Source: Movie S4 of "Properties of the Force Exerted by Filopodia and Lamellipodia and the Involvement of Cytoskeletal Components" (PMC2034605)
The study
The authors culture dorsal root ganglion neurons from 10 to 12 day old rats on poly-L-lysine-coated glass, and use optical tweezers (an infrared laser trap holding a small bead) to study the mechanics of filopodia and lamellipodia at growth cones, the tips of growing neurites.

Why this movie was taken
A 1 µm amino-coated silica bead is trapped in front of the tip of a filopodium, to look at its interaction with the bead along the filopodium's own axis. No drug treatment is mentioned. Transmitted-light imaging, one panel, no fluorescent marker; cultures kept at 37°C. The cross most likely marks the bead's resting position in the trap, as in the paper's figures. The other round objects are not identified. Trap stiffness is 0.006 pN/nm in the caption (0.008 in the figure legend). Scale bar 2 µm. The printed clock, in seconds, runs from 72.60 to 85.75. The stated rate is 20 Hz, but 151 frames over this time average about 0.09 s apart.

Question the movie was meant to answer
How do the filopodium and the bead behave over time, and does the bead's position relative to the cross change, and if so when and in which direction?

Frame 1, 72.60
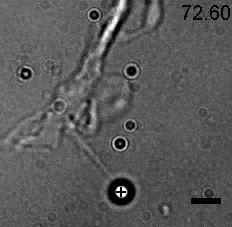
A sensory neuron's growth cone is exploring the glass ahead of its neurite, whose thick shaft widens into thin, veil-like lamellipodia and sends one straight filopodium, roughly 4 µm long, toward the trapped bead. From other work, a filopodium is a membrane tube around a bundle of parallel actin filaments with their growing ends at the tip. Polymerization there pushes the membrane outward, while myosin-driven and membrane-driven retrograde flow carries the bundle back toward the growth cone, so the balance between the two sets whether the tip advances, stalls or withdraws.

The bead serves as a force sensor in the filopodium's path. Growth against it should push it away from the growth cone, whereas adhesion followed by retraction should pull it back; its amino coating probably favours sticking to the negatively charged cell surface. At the quoted stiffness, each 100 nm of displacement would correspond to about 0.6–0.8 pN.

For now the bead sits on the cross, so no net axial force is evident. The filopodium already reaches the bead's rim, but the bead's diffraction halo hides the last stretch, so this frame cannot distinguish a tip just short of the bead from one touching or attached without load.

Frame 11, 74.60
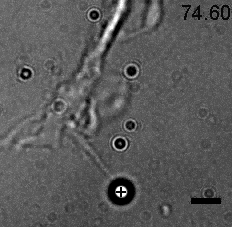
The filopodium holds its reach without any lasting push or pull on the bead, but the calm is broken once: at 73.40 the bead lies roughly 50–70 nm toward the growth cone, along the shaft, and is back by the next frame 0.2 s later. In this trap that is about 0.3–0.6 pN, several times the bead's usual scatter of about 10 nm, so a brief tug or touch by the tip is possible; a rare thermal or trap fluctuation is the alternative. Otherwise the bead stays on the cross and the shaft ends in its halo, so actin assembly at the tip probably roughly balances retrograde flow. Filopodial tips in other work can reach 0.8–1 µm/s (PMC3749134), and growth that fast would have shoved the bead; slow growth within the hidden stretch cannot be excluded.

The lamellipodia are more active. The ruffle beside the filopodium's base narrows and loses its rounded front, and the nearby part of the shaft drifts some 0.07 µm sideways toward it. The broad veil's neurite-side margin slides about 0.1 µm back along the neurite, as retrograde flow or refolding would produce, while the far lamellipodium's border reaches slightly outward.

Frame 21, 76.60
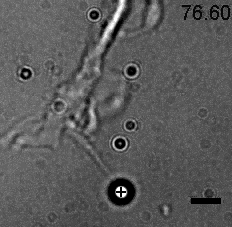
The filopodium and its actin bundle still put no detectable net load on the bead. The bead stays within about 20 nm of the cross through 76.60, while the shaft keeps its reach and still ends in the halo. The shaft is now gently bowed: since 72.60 its part nearest the growth cone has moved about 0.12 µm toward the ruffle, whereas its distal end has moved only about 0.04 µm. A sideways tug as the adjoining ruffle reshapes probably explains this better than compression, because the bead is not pushed. With four seconds and no lasting displacement, sustained strong pushing or pulling becomes unlikely, although a loose contact remains possible.

The growth cone's sheets keep remodelling away from the bead. A fold near the distal end of the far lamellipodium becomes a distinct, elongated streak, while the sheet's corner nearest the filopodium stays where it was. The broad veil's neurite-side margin continues back along the neurite by another 0.1 µm. The mechanical quiet is therefore local to the filopodium's tip.

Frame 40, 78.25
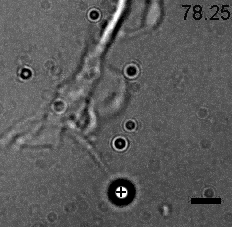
The filopodium still delivers no lasting force to the bead, although this interval ends with an outward displacement. The bead stays near the cross until 78.15, then at 78.20–78.25 moves roughly 40–60 nm along the shaft's axis, away from the growth cone. That would mean about 0.2–0.5 pN of push. It is about four times the bead's usual scatter from frame to frame, so a brief touch by the tip is plausible, but one swing in so soft a trap does not prove growth against the bead.

The shaft keeps its overall reach and its bow slowly deepens, its proximal part leaning slightly further toward the ruffle. Its last stretch looks a little fainter at 78.25, no more than its ordinary frame-to-frame variation, so neither tilt nor withdrawal needs to be invoked.

The nearby sheets keep reshaping. The broad veil gains a sharper, more continuous curved rim as that rim draws about 0.1 µm toward the neurite, and a small bump becomes distinct beside the shaft where the ruffle meets it. Actin assembly or folding of the ruffle could produce this bump.

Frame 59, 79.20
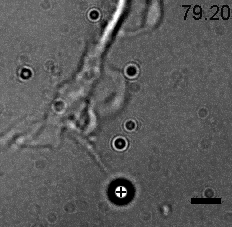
The filopodium exerts no lasting push or pull on the bead. The outward offset of 78.25 fades over about 0.15 s and the bead is back near the cross by 78.40. A free bead in this trap should forget a thermal kick within a few milliseconds, so an offset that decays over several frames leaves room for a brief contact with the tip, though slow trap or fluid motion could do the same. Actin-driven growth against the bead should have kept it displaced or pushed it further, which does not happen. One smaller swing of 30–40 nm toward the growth cone follows at 79.05 and is also soon lost.

The shaft keeps its reach. Its bow deepens a little more, its proximal part still leaning toward the ruffle, without a matching steady bead displacement, so it does not show compressive buckling. Loose contact with the bead remains possible.

The sheets are quieter than before. The broad veil's neurite-side margin creeps back by some 0.04 µm, while the ruffle at the filopodium's base largely keeps its shape.

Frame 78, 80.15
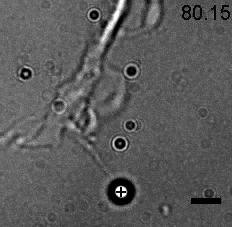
The filopodium and the trapped bead remain close to a mechanical standoff, apart from one sharp swing. At 79.65 the bead lies roughly 60–80 nm beyond the cross, away from the growth cone and almost exactly along the shaft's axis; 0.05 s later it is back. This is the largest excursion so far, equivalent to about 0.4–0.6 pN and over five times the usual scatter. A momentary push or collision by the tip could cause it, as could a rare thermal or trap fluctuation; the shaft shows no advance that would decide between them. Otherwise the bead stays within about 25 nm of the cross through 80.15. The shaft's last stretch can be followed slightly deeper into the halo at 80.15, but its visible end varies as much from frame to frame, so this does not show extension.

The shaft's bow toward the ruffle is now at its deepest so far, yet the bead carries no steady load with it. The ruffle and bump near the filopodium's base stay in place, and the broad veil's neurite-side margin slips a further 0.05 µm back along the neurite.

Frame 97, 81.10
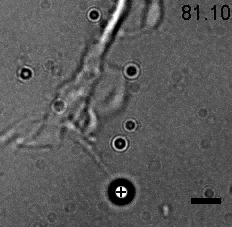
The filopodium shows no growth or withdrawal strong enough to load the bead. Through 81.10 the bead is at its quietest, within about 20 nm of the cross, so any net force is only a fraction of a piconewton. The shaft still ends in the bead's halo, and its bow toward the ruffle relaxes slightly. The slightly deeper reach seen at 80.15 is not built upon, which argues against steady actin-driven extension. After more than eight seconds without a lasting offset, the tip is probably either just short of the bead or touching it without significant load; the hidden last stretch still prevents a choice between them.

The ruffle and bump at the filopodium's base hold their shape. On the far lamellipodium, the bright fold becomes slightly more streak-like and the lower edge's outer end shifts about 0.1 µm away from the filopodium, probably through continued actin-driven ruffling or tilting. The broad veil's neurite-side margin moves back along the neurite faster than before, about 0.1 µm in one second, close to the 0.08 µm/s retrograde flow measured in other DRG lamellipodia (PMC4713067). None of this visibly reaches the bead.

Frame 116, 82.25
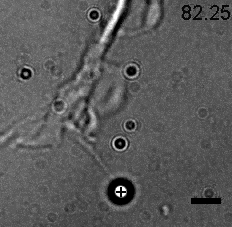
The filopodium still puts no clear load on the bead, though the interval holds two brief hints of inward displacement, at 81.85 and 82.25, when the bead lies about 30–45 nm toward the growth cone along the shaft. That would be a pull of about 0.2–0.4 pN, and between the two the bead returns to the cross. These are about three times its usual scatter, so short tugs by an adhering tip are possible, but adhesion followed by retraction should hold the bead back, and nothing does. The shaft still reaches the halo with no visible shortening.

The broad veil beside the central growth cone changes most. Its internal fold lengthens into a streak parallel to the neurite and shifts roughly 0.3 µm backward, and its neurite-side margin sweeps about 0.2 µm back along the neurite in just over a second, about twice the retrograde flow rate reported for other DRG lamellipodia. The outer rim also draws slightly inward. This looks like refolding or tilting of the actin-supported sheet added to any retrograde flow.

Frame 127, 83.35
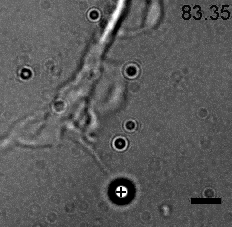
The filopodium still does not load the bead in a sustained way. The inward offset at 82.25 is gone by the following frames, and at 83.35 the bead lies roughly 30–45 nm to one side of the shaft's axis, with only about 10 nm directed outward. A sideways swing is not what growth or retraction along the filopodium would produce, so fluctuation of the bead in the soft trap is the likely cause. The shaft keeps its reach. Its bow toward the ruffle persists and sits slightly further out along the shaft; slow lateral swaying or the adjoining ruffle could do this, and the bead shows no clear axial push.

The far lamellipodium changes most. Its upper margin, a nearly straight streak at 82.25, becomes a rounded rim within about half a second, while the bright fold at its distal end fades and the lower edge gains a more continuous bright border. Such rapid reshaping probably reflects unfolding or tilting of the actin-supported sheet, more than new assembly. The broad veil's neurite-side margin keeps moving back along the neurite at about 0.1 µm/s.

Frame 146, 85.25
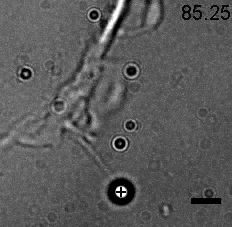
The filopodium again transmits no sustained force to the bead. The sideways offset of 83.35 is lost at once, and the bead stays within about 20 nm of the cross through 85.25. Over these two seconds the shaft's proximal bow relaxes gradually, by roughly 0.04 µm. Because the bow straightens slowly while the bead does not move with it, lateral swaying or a changing tug from the adjoining ruffle explains it better than compression from growth against the bead.

At the filopodium's base, the rounded bump becomes a streak nearly parallel to the shaft, with a sharper dark gap between them, probably as the actin-supported ruffle folds or tilts, or as a small process forms beside the shaft. The far lamellipodium largely keeps its rounded upper rim. The broad veil's neurite-side margin travels another 0.2 µm back along the neurite. After more than 12 seconds, the growth cone has remodelled its sheets without any lasting push or pull on the bead.

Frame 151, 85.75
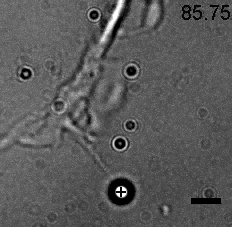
The filopodium ends the recording without having put a lasting load on the bead, which remains within about 20 nm of the cross through 85.75. The shaft keeps its overall reach, but the stretch nearest the growth cone fades and shifts very slightly toward the ruffle, so its base becomes hard to place. The bead does not respond, which favours swaying or tilting of this stretch over compression.

At the filopodium's base, the ruffle's separate streaks merge into a more continuous ridge beside the shaft, extending the reshaping seen at 85.25.

Over about 13 s the bead shows only brief, reversible offsets in differing directions, the largest being one frame at 73.40 toward the growth cone and one at 79.65 away from it, each along the shaft and below about 0.1 µm. In other work DRG filopodia push with 1–2 pN and never more than 5 pN (PMC3749134); even 1 pN here would displace the bead by roughly 125–170 nm. Sustained force of that size is therefore unlikely, although momentary weak contacts, or growth too slow to load the bead, remain possible.

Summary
The growth cone holds one filopodium near the trapped bead while its lamellipodia remodel. From other work, actin assembly at a filopodium's tip opposes retrograde flow of its bundle; their balance decides whether it would push, stall or pull. From 72.60 to 85.75, the shaft keeps its direction and overall reach, and no force lasts on the bead. Its proximal part drifts sideways toward the adjoining ruffle, giving a gentle bow of about 0.1 µm that deepens until about 80.15 and relaxes by 85.25; the stretch at the base fades at 85.75. The bead does not move with the bow, which favours sway or a sideways tug over buckling.

The sheets are busier. The broad veil's neurite-side margin slides back along the neurite throughout, fastest between 81.10 and 82.25, when its inner fold becomes a streak. The far lamellipodium's fold sharpens by 76.60 and fades by 83.35, as its upper rim rounds within half a second. At the filopodium's base, a bump appears by 78.25, becomes a streak by 85.25 and merges into a ridge by 85.75. None of this steadily loads the bead, which suggests the sheets and the filopodium's axial force are weakly coupled here.

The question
The movie answers partly. The filopodium stays in place and the bead shows no lasting displacement from the cross. Its usual scatter is about 10 nm per axis, less than the 23–26 nm of free thermal motion expected in this trap, probably because the camera averages over each exposure. Against that scatter three brief excursions stand out, all along the shaft's axis: about 50–70 nm toward the growth cone at 73.40 (one frame), 40–60 nm outward at 78.25 (fading over about 0.15 s) and 60–80 nm outward at 79.65 (one frame). Weaker inward swings of 30–45 nm follow at 81.85 and 82.25, and a sideways one at 83.35. Momentary pushes and tugs of a few tenths of a piconewton by the tip could explain the axial excursions; rare thermal or trap fluctuations remain an alternative. Sustained axial force above a few tenths of a piconewton is unlikely. Contact is unresolved because the halo hides the tip, and the clock's uneven steps of 0.05–0.2 s could hide shorter collisions.

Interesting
1. The broad veil's neurite-side margin moves roughly 1.1 µm back along the neurite, about 5 µm/min on average and about twice as fast from 81.10 to 82.25, and its inner fold also shifts backward. The average matches the 0.08 µm/s retrograde flow of other DRG lamellipodia (PMC4713067), but refolding could contribute. I am fairly sure of the movement, unsure of the cause. Actin speckle imaging with and without blebbistatin would test it.

2. The bead's three largest excursions all lie along the filopodium's axis (73.40, 78.25, 79.65), and axial swings become smaller after about 80. This could mean intermittent contact with the tip, or chance. Confidence in the excursions is high, in the cause low. Fast bead tracking with the filopodium present and absent, plus a membrane label at the tip, would separate these.

3. The ruffle beside the filopodium gains a bump that becomes a ridge along the shaft (78.25 to 85.75), while the shaft bows toward the ruffle. The ridge could be a fold or a new filopodium forming, and the ruffle may be tugging the shaft. The shape change is clear, its identity uncertain. Actin and fascin or VASP markers would distinguish a bundle from a folded sheet; laser ablation of the ruffle would test the tug.

